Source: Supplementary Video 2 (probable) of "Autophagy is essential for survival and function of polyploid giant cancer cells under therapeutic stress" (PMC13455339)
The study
The authors use paclitaxel to enrich PGCCs, enlarged and often multinucleated tumour cells, from human breast cancer (MDA-MB-231) and ovarian cancer (HEY) lines, grow daughter cells from them, and test what autophagy does in their survival, nuclei and movement.

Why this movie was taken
It belongs to the scratch wound assays. Cells grown to confluence on collagen were scratched with a pipette tip, stained with Hoechst and filmed live for 12 h. The single greyscale panel shows Hoechst only: bright objects are DNA/nuclei, and cell bodies are not visible. The authors identify PGCCs by their large nuclear area. Cell line, and whether these are parent or daughter cells, are not labelled. Video 2 has no stated treatment; Videos 3 and 4 are daughter cells with DMSO (vehicle) or bafilomycin A1 (autophagy inhibitor). No printed clock or scale bar; only about 32 of the 233 frames are distinct.

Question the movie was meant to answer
Do PGCCs at a scratch wound change position over 12 h, and if so, how do they move relative to the wound?

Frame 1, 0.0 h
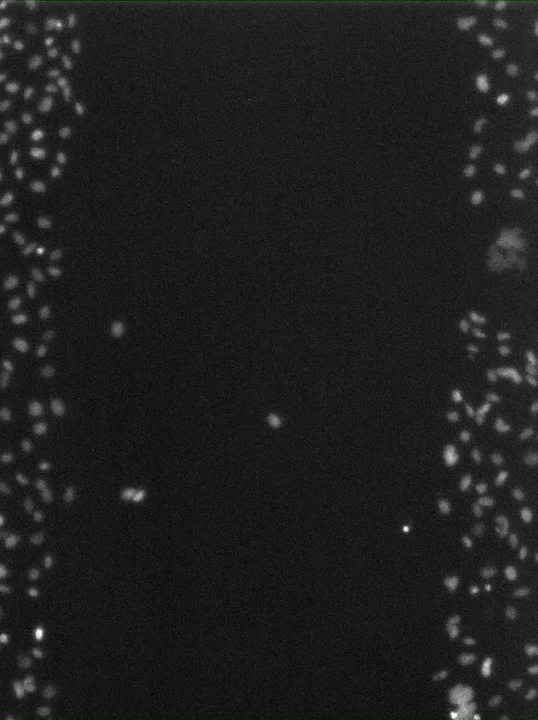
This is a wounded monolayer of human breast or ovarian cancer cells on collagen, probably daughter cells descended from PGCCs and given only vehicle (DMSO), with large-nucleus PGCC candidates among cells with ordinary-sized nuclei. Scratching removes neighbours and exposes free collagen. In migrating cells generally, actin-driven protrusions then extend into the free space, integrins grip the matrix, and actomyosin pulls the cell body and nucleus along. Hoechst shows only DNA, so nuclear position must stand in for cell position, and protrusions will go unseen.

The wound is still open: two nuclei-rich margins face each other across an almost empty gap. A few cells lie within it, including one with paired nuclei that could be binucleate or two touching cells; they were probably left by the pipette tip or resettled. The small, intensely bright body near the right margin is probably condensed chromatin of a dying cell.

The clearest PGCC candidate lies just behind the right margin, its broad, dim, multilobed DNA about three times wider than neighbouring nuclei. The nuclei-poor zone around it fits a large cytoplasm, though that is inferred. A second large cluster lies at the lower end of this margin, but may include overlapping cells. The test is whether such cells, with their bulky nuclei, move into the gap, along its edge, or stay put. One frame cannot show movement.

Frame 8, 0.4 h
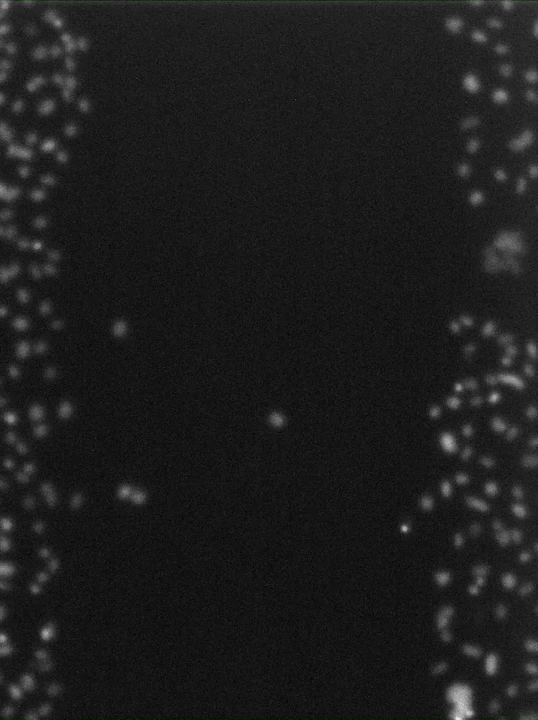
Ordinary-sized cells at both margins have begun moving into the gap, soonest and furthest on the lower right margin, where several leading nuclei have advanced by about a nuclear width or more. The dying-cell candidate and the lone cells in the gap have hardly moved, so this is not stage drift. The advance probably reflects protrusion into free collagen followed by pulling of the nucleus, with some possible early spreading of a crowded sheet once its neighbours were removed.

The multilobed PGCC candidate keeps its shape and shifts only slightly toward the gap, and the lower cluster also stays nearly in place. A moderately large, bright nucleus at the right edge, a weaker PGCC candidate, has instead moved mainly along the margin while a smaller neighbour moved inward. One interval cannot establish a preference.

The paired nuclei have separated slightly, which favours two touching cells but does not exclude one binucleate cell. Softer focus makes nuclei look rounder, so I would not read shape changes yet.

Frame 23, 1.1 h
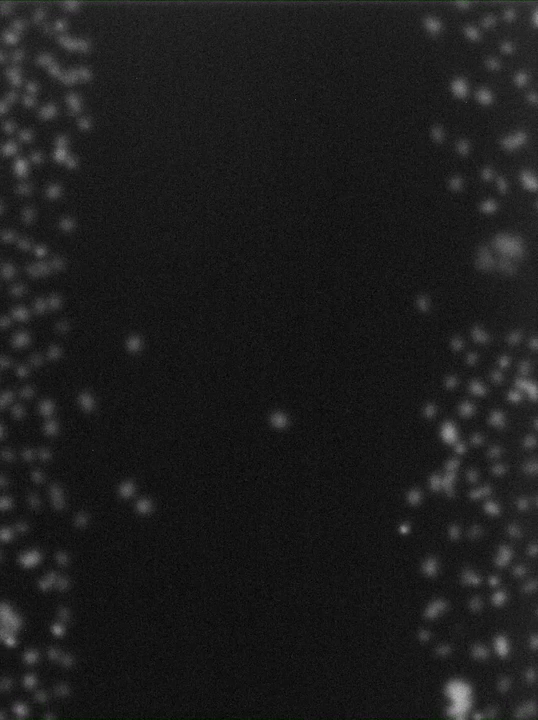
Ordinary-sized cells keep invading, but individually rather than as an even front. The boldest, starting just below the multilobed PGCC candidate, moves about two nuclear widths into the gap, angling across in front of it. Leading cells above it also advance, while one nearby drops back. This loose behaviour suggests weak coupling between neighbours, each probably steering by its own protrusions.

The multilobed candidate barely advances, yet its whole group of lobes turns clockwise by roughly 15–20° without losing its arrangement. Such turning on the spot suggests one connected nuclear group, probably twisted by its own cytoskeleton while the cell stays attached. The lower cluster stays put. The weaker candidate at the right edge slides a little further along the margin without entering the gap. A new large, bright nuclear mass enters from the field edge behind the left margin, shifting toward the wound; it could be a PGCC or overlapping nuclei.

The paired nuclei separate further, making two cells more likely. One stray cell near the left margin now migrates, while the central one barely moves.

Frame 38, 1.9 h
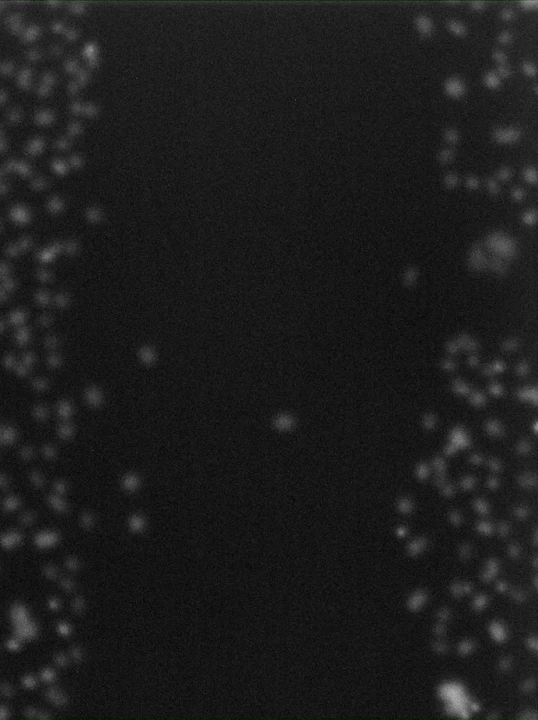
Both margins keep closing in, and two large-nucleus candidates now move slowly with them. The multilobed PGCC candidate shifts toward the gap by roughly half an ordinary nuclear width, its lobes keeping their arrangement, as expected if one cell body carries them together. The large mass behind the left margin advances somewhat further. These movements oppose each other, so stage drift cannot explain both. The lower cluster mainly tilts, which may be rotation or rearrangement of overlapping nuclei.

Smaller cells move faster but wander more. The cell in front of the multilobed candidate first goes inward, then turns along the wound edge, covering about four times the candidate's distance. Open space therefore does not fix its heading; probably its dominant protrusion has shifted. Leaders on the lower right margin press inward around the nearly stationary dying-cell candidate, while one higher up slides along the edge and slightly back.

The former pair is now well separated, so these are almost certainly two cells.

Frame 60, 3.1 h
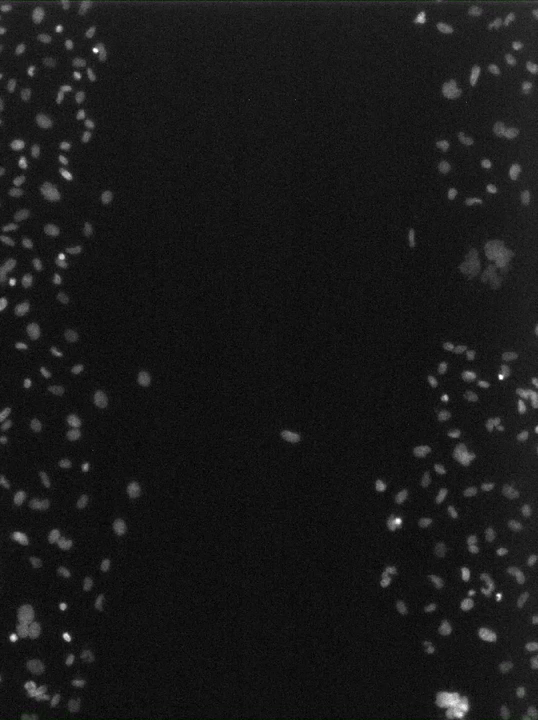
Both sheets continue to send in single cells. On the lower right margin, leading nuclei advance about two nuclear widths, while the cell in front of the multilobed candidate runs about three along the edge, its nucleus now elongated that way. One stray cell near the left margin retreats. Free space probably biases these cells without dictating their heading.

The large-nucleus candidates move less. The multilobed one travels more along the wound, about two-thirds of a nuclear width, than into it, about a third, and turns by roughly another 10°. The left-hand mass gains about a third of a width inward, and the lower right cluster barely moves. Restored focus shows the first as several dim lobes or nuclei and the second as three rounded nuclei, fitting multinucleate PGCCs, though without membranes touching cells remain possible. A mass at the right field edge resolves into ordinary nuclei, weakening it as a candidate.

A neighbour has crossed to the gap side of the dying-cell candidate, their signals now overlapping: passage beneath it or engulfment are both possible. Other condensed bodies seen now need not be new deaths, since focus reveals them.

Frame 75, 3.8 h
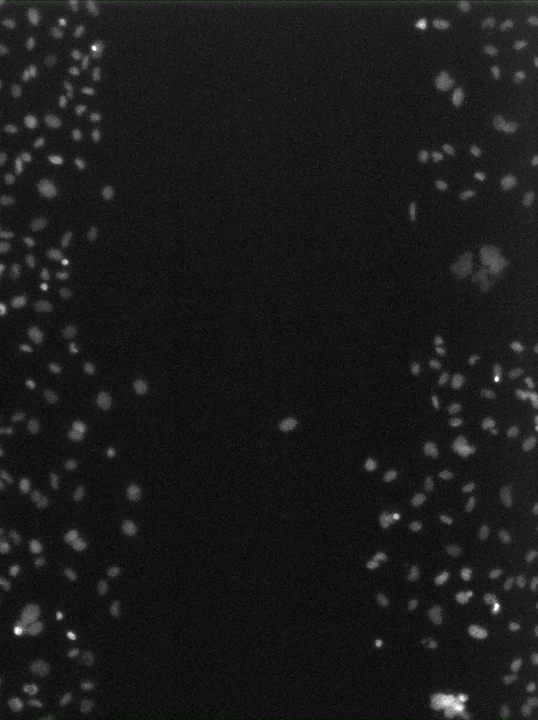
Ordinary-sized cells keep entering the gap singly, while the large-nucleus candidates creep. At the left margin a small nucleus advances about two nuclear widths, and leaders on the lower right margin go inward while also slanting along the wound. The elongated cell runs about two widths along the edge with almost no inward gain, so it keeps its heading, as expected of a cell with a stable front-rear axis.

The multilobed PGCC candidate gains about half an ordinary nuclear width toward the gap while its lobes turn together by about 10° clockwise, continuing the earlier rotation. The left-hand mass advances less, and a condensed body now overlaps it; the lower right cluster edges slightly inward. Hauling such bulky nuclei is probably slow, but they do follow the wound.

The cell touching the dying-cell candidate pulls ahead while the bright body stays nearly still, which favours passage over engulfment. A compact bright body newly seen in the gap has no traceable origin, so it may be a loose cell that settled.

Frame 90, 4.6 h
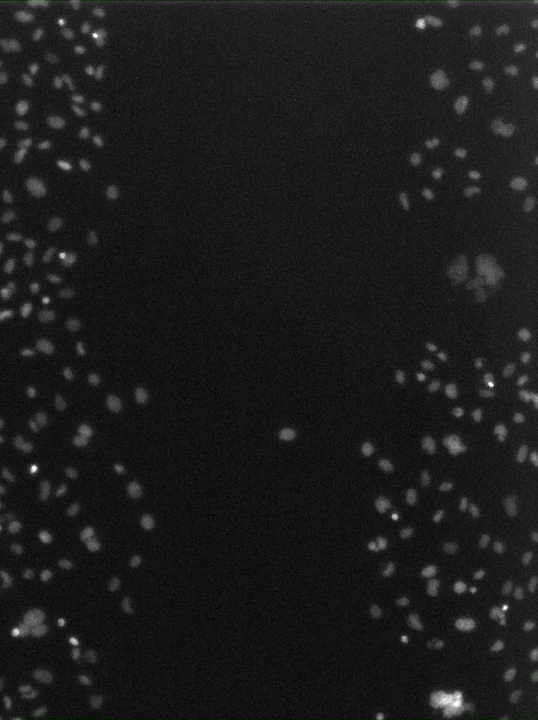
The multilobed PGCC candidate keeps moving but now travels mostly along the wound edge: about two-thirds of an ordinary nuclear width along it, and less than half that inward. Its lobes move together, which again fits one cell body carrying them. The left-hand mass creeps slightly inward and the lower right cluster stays put.

Smaller cells remain the main invaders. Leaders on the lower left margin and one on the lower right advance about two nuclear widths, while others near them slide along the edge. At the lower left, two touching nuclei advance together, keeping their spacing, so they may belong to one binucleate cell. The elongated cell slows along the edge and starts inward, probably repolarising.

The cell beside the dying-cell candidate has now separated from it, further favouring passage over engulfment. The bright body lately seen in the gap moves steadily back toward the right margin, so it is not firmly settled. A compact bright object newly visible in the left sheet could be mitotic, dying or loose.

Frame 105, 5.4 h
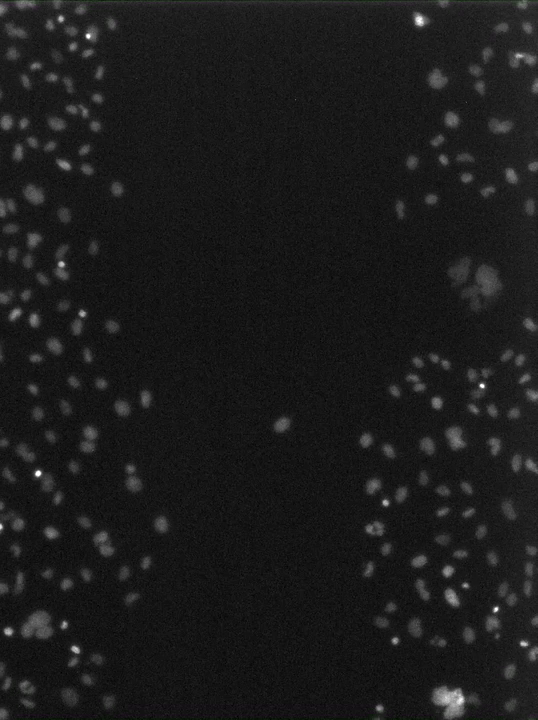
The lower right margin now flows largely along the wound rather than across it: several neighbouring leaders travel the same way by one to one and a half nuclear widths, with only modest inward gain. The dying-cell candidate, nearly still until now, travels with them by over a width, so it is probably stuck to or dragged by a neighbour. Local contact guidance or mechanical coupling might align the stream, tempering the weak-coupling idea. Among them, a moderately large nucleus covers about two widths, its long axis turning toward its path, so a larger nucleus need not mean slow movement.

The multilobed PGCC candidate moves the opposite way along the edge, excluding stage drift. Its right and lower lobes shift up to a nuclear width while the left lobe stays nearly fixed, because the whole group turns clockwise by about 15° as it slides. Lobes turning together support one connected nuclear group over loosely adjacent cells. The left-hand mass creeps inward, separating from its condensed companion.

The lower left margin still advances inward, its touching nuclei travelling together. The central lone cell has become more mobile.

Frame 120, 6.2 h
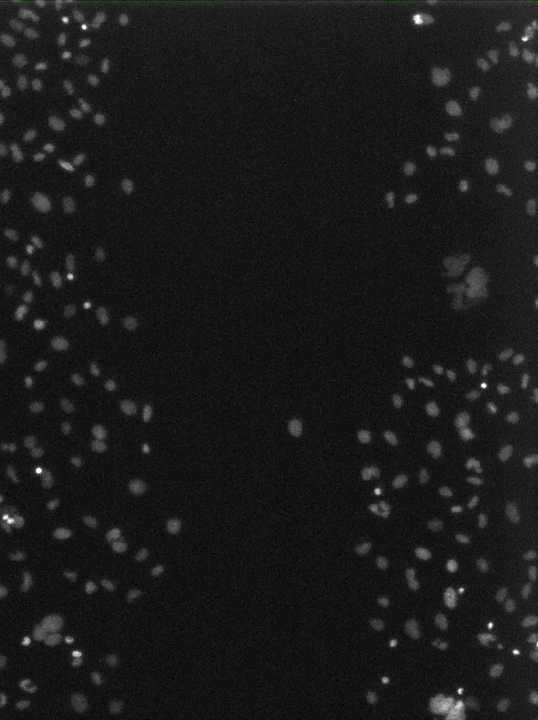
The multilobed PGCC candidate turns back toward the gap and makes its fastest turn so far. It moves inward by about three-quarters of an ordinary nuclear width while its lobes rotate together by some 20–25° clockwise, so the trailing and lower lobes sweep forward and the leading left lobe hardly moves. Circulating actomyosin can rotate single nuclei this way in other carcinoma-derived cells [PMC12387757]; whether it does so here is a guess. The left-hand mass makes one of its larger steps, nearly a nuclear width inward with its three nuclei in formation, and matches many of its neighbours. The lower right cluster moves little.

On the lower right margin, the leaders still slide along the edge together, which strengthens the case for local alignment, and the dying-cell candidate goes with them. Among them a cell with a fragmented nucleus covers about one and a half widths, so it is probably alive and multilobed or micronucleated, as paclitaxel can cause, rather than apoptotic. Nearby, a large nucleus resolves into two touching bodies that travel together, either binucleate or overlapping. The central lone cell moves about a width toward the right margin.

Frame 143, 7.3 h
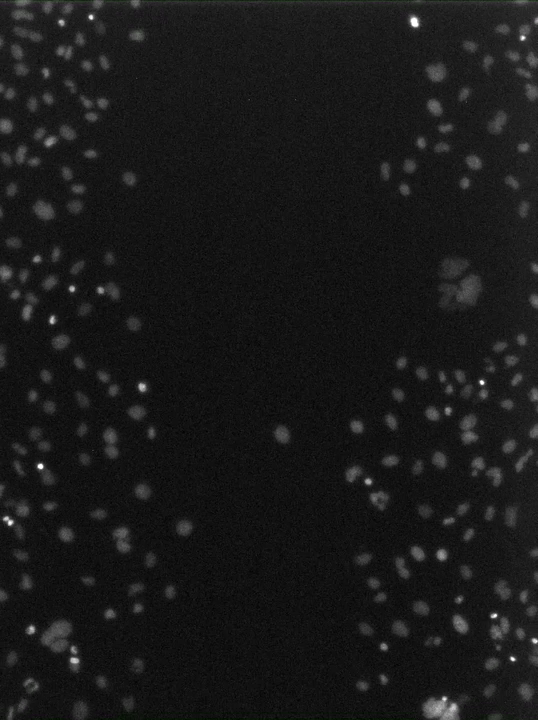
The multilobed PGCC candidate keeps creeping and turning as a unit: it gains about half an ordinary nuclear width inward, nearly all of it before 7 h, then almost stalls, while its lobes rotate together by another 15° or so. This turn carries the right and lower lobes forward by up to about two-thirds of a width and leaves the upper lobe behind, so translation and rotation seem to continue together. The left-hand mass moves about as far, inward and along the edge, with its three nuclei in formation. The lower right cluster also creeps inward by about half a width.

On the lower right margin, the common flow splits. Upper leaders still slide toward the multilobed candidate, but lower cells, including a moderately large nucleus covering about two widths, go the other way. Alignment is therefore local. The fragmented nucleus persists, further favouring a living cell.

At the left margin, another touching pair advances together, possibly binucleate. A nearby nucleus compacts and brightens, entering either mitosis or death. The central lone cell reverses, as expected of unguided wandering.

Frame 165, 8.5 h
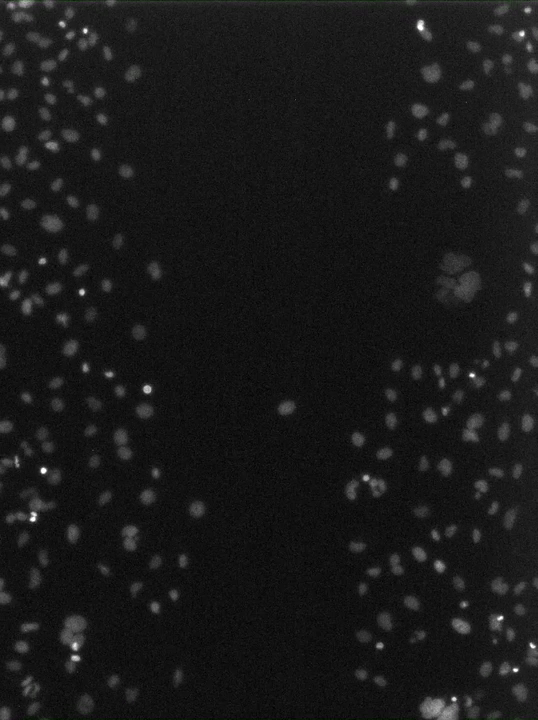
The left-hand PGCC candidate makes one of its largest steps so far, a little over an ordinary nuclear width toward the wound and slightly along it, with its three nuclei together. It outpaces the touching pairs at the same margin. The condensed body ahead of it barely moves and now overlaps its nuclei, so the mass is probably crawling over or under it. The multilobed candidate, by contrast, shifts only about a third of a width along the edge without clear inward gain, and the lower right cluster stays put. PGCC-like cells thus seem to advance intermittently.

Smaller cells cover more ground but not always inward: one at the left margin drives about three widths into the gap, while an upper right leader runs about as far along the edge, retreating slightly. The central cell travels about two widths parallel to the wound.

A compact left-margin nucleus becomes ring-like without dividing, favouring death by chromatin condensation, though mitotic arrest remains possible.

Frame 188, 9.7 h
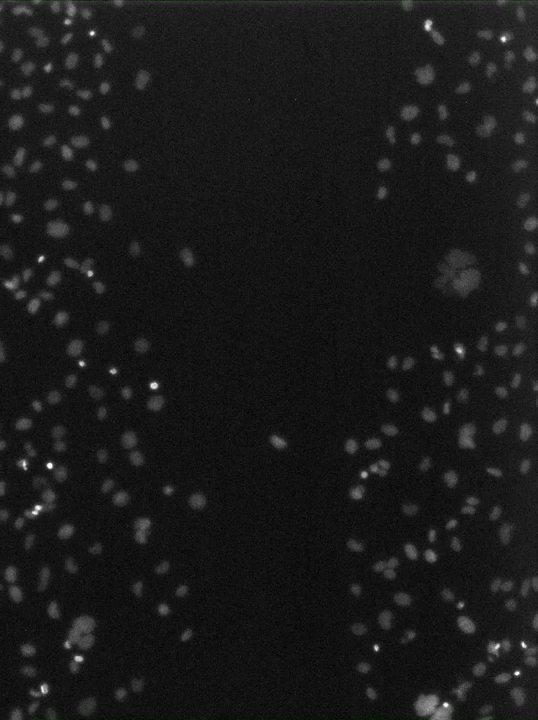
The left-hand PGCC candidate continues toward the wound, but in a burst: its three nuclei advance together by about half an ordinary nuclear width, mostly early, then nearly stall. The condensed body that overlapped them now lies at their trailing edge, supporting passage over or under it rather than engulfment. The multilobed candidate makes no inward gain; its lobes turn together by about 15° as it slides back along the edge by nearly half a width, so rotation continues without advance. The lower right cluster creeps inward by about half a width. Each probably cycles between traction and pause independently.

Some smaller cells move faster. One leader on the left margin pushes steadily about two and a half widths inward, whereas cells lower on that margin turn and run along it. Upper right leaders gain about a width inward.

A bright body in the lower right sheet travels with an ordinary-looking nucleus, so it may be carried or engulfed debris. The central cell speeds up late as its nucleus becomes narrower and brighter; this could be reshaping during migration or early mitosis. The ring-like left-margin nucleus still has not divided, further favouring death.

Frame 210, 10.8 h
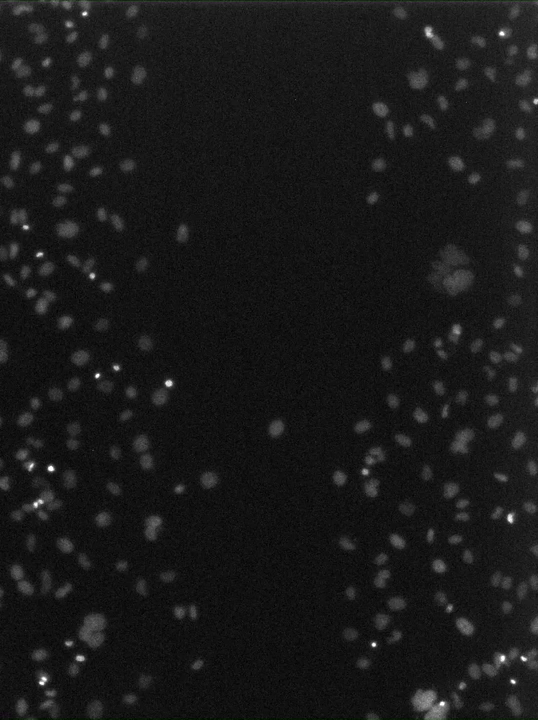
The multilobed PGCC candidate resumes its inward creep after a pause. Its lobes shift together by about half an ordinary nuclear width, mostly late in the interval, and turn by roughly another 10°, as expected if one cell body carries all its nuclei. The left-hand mass gains nearly a width more steadily, its three nuclei in formation and the condensed bodies left behind. Both candidates thus converge on the gap, while the lower right cluster barely shifts.

Some smaller cells are faster but less consistent. An upper right leader surges about two widths inward, whereas a lower right leader runs as far along the edge and its neighbour retreats about a width.

The central cell's nucleus broadens and dims again without dividing, so its earlier narrowing was reshaping, not early mitosis.

In the lower right sheet, a moderately large nucleus disappears within about half an hour as an intensely bright, compact body appears more than three nuclear widths away. Rapid condensation with rounding and detachment could link the two, in death or mitosis. The body may instead be a separate loose cell that settled while the nucleus drifted out of view.

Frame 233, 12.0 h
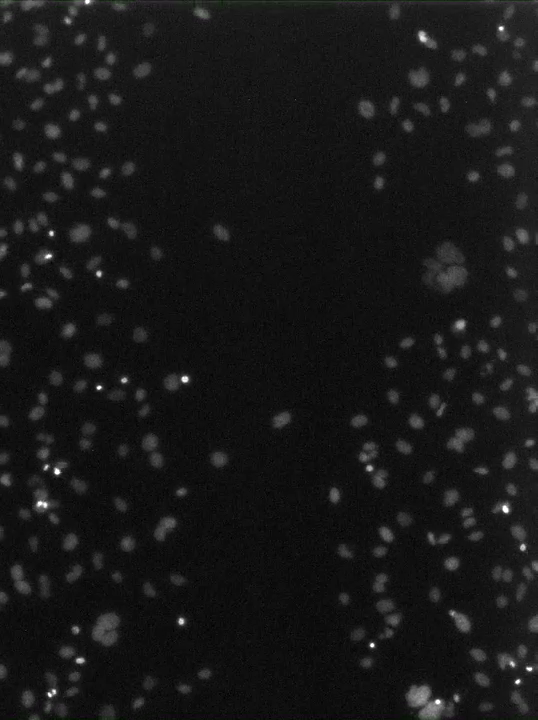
All three PGCC candidates now move toward the wound. The left-hand mass advances steadily by about an ordinary nuclear width with its three nuclei in formation. The multilobed candidate and the lower right cluster each creep inward by about a third to half a width, and the multilobed candidate's rotation has stopped. Because they approach from opposite margins, drift cannot explain this. Over 12 h such cells do change position, slowly and intermittently, with a net bias toward free space, probably through cycles of traction and pause.

A few smaller cells move much faster and more erratically. A leader on the upper left margin drives over two widths inward, then turns along the edge. At the lower left, two adjacent nuclei part: one runs nearly five widths along the wound while the other condenses abruptly without visibly dividing, by death or mitosis. The condensed body in the lower right sheet also remains undivided, favouring death, though mitotic arrest remains possible.

The gap stays wide open, so invasion by single cells has narrowed it without closing it.

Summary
Scratching exposed free collagen, and both breast or ovarian cancer sheets began sending single cells into it by 0.4 h. Actin protrusion and actomyosin traction probably drive this, but Hoechst shows only nuclei. The boldest ordinary-sized leaders moved fastest but often turned along the edge, and from about 5 h neighbours on the lower right margin streamed together before splitting at about 7 h. Coupling is therefore loose and local.

Large-nucleus PGCC candidates advanced slowly. The multilobed one crept inward from about 1.5 h, slid along the edge around 3–5.4 h, turned back inward, paused at about 7.5–10 h, then resumed. Its whole nuclear group also rotated clockwise by roughly 130–140°, fastest at 5.4–6.2 h. The left-hand, apparently trinucleate mass, which entered by 1.1 h, moved most after 5.4 h. The lower right cluster crept inward throughout. Bursts and pauses were not synchronised, so each cell probably cycles its own traction. By 12 h the foremost nuclei had narrowed the gap by nearly half and the denser margins by about a third.

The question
Yes, the PGCC candidates change position, with slow, intermittent net movement into the wound from opposite margins, which excludes drift. The multilobed candidate gains nearly five ordinary nuclear widths inward over 12 h, the left-hand mass six to seven (from 1.9 h) and the lower right cluster about three. Ordinary nuclei followed from 3.1 to 12 h gain about three inward on average, against about three for the multilobed candidate and six for the left-hand mass, whose path is also straighter than most. The candidates therefore keep pace with their neighbours or exceed them, which fits the slow but persistent movement reported for MDA-MB-231 PGCCs on collagen [PMC6085392].

The movie answers this partly: displacement is clear, but only three candidates were followed, PGCC identity rests on nuclei alone, and directed migration cannot be separated from passive spreading. This is most likely the DMSO daughter-cell movie: the paper's Video 2 follows one PGCC along a drawn track toward the wound. In the bafilomycin movie large nuclear clusters also move inward and the gap also narrows but stays open, so one movie per condition cannot show an autophagy effect.

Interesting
1. The multilobed candidate's lobes turn almost as one body, through more than a third of a revolution, before stopping near 11 h. This favours one cell with mechanically linked nuclei. In Caco-2 carcinoma cells a dorsal actomyosin ring rotates the nucleus [PMC12387757]; whether it does here is a guess. The rotation is clear, the cause is not. Actin and tubulin labels, with blebbistatin and nocodazole, would test it.

2. A cell whose nucleus becomes fragmented can be followed from about 3.8 h, first as a two-lobed nucleus, to 12.0 h, travelling many nuclear widths. Nuclear fragmentation may therefore be survivable, perhaps a legacy of paclitaxel. I am fairly confident that it is alive. Lamin and caspase reporters would distinguish multilobed or micronucleated cells from apoptotic ones.

3. Condensed bright bodies rise from about 16 to 26, but nuclei in view rise in proportion, so they stay near 9% of nuclei and give no evidence of increasing death. A few nuclei do condense during the movie, and some bodies travel more than three nuclear widths beside ordinary or lobed nuclei, so living neighbours probably carry or engulf them. Membrane and annexin V labels would test this.

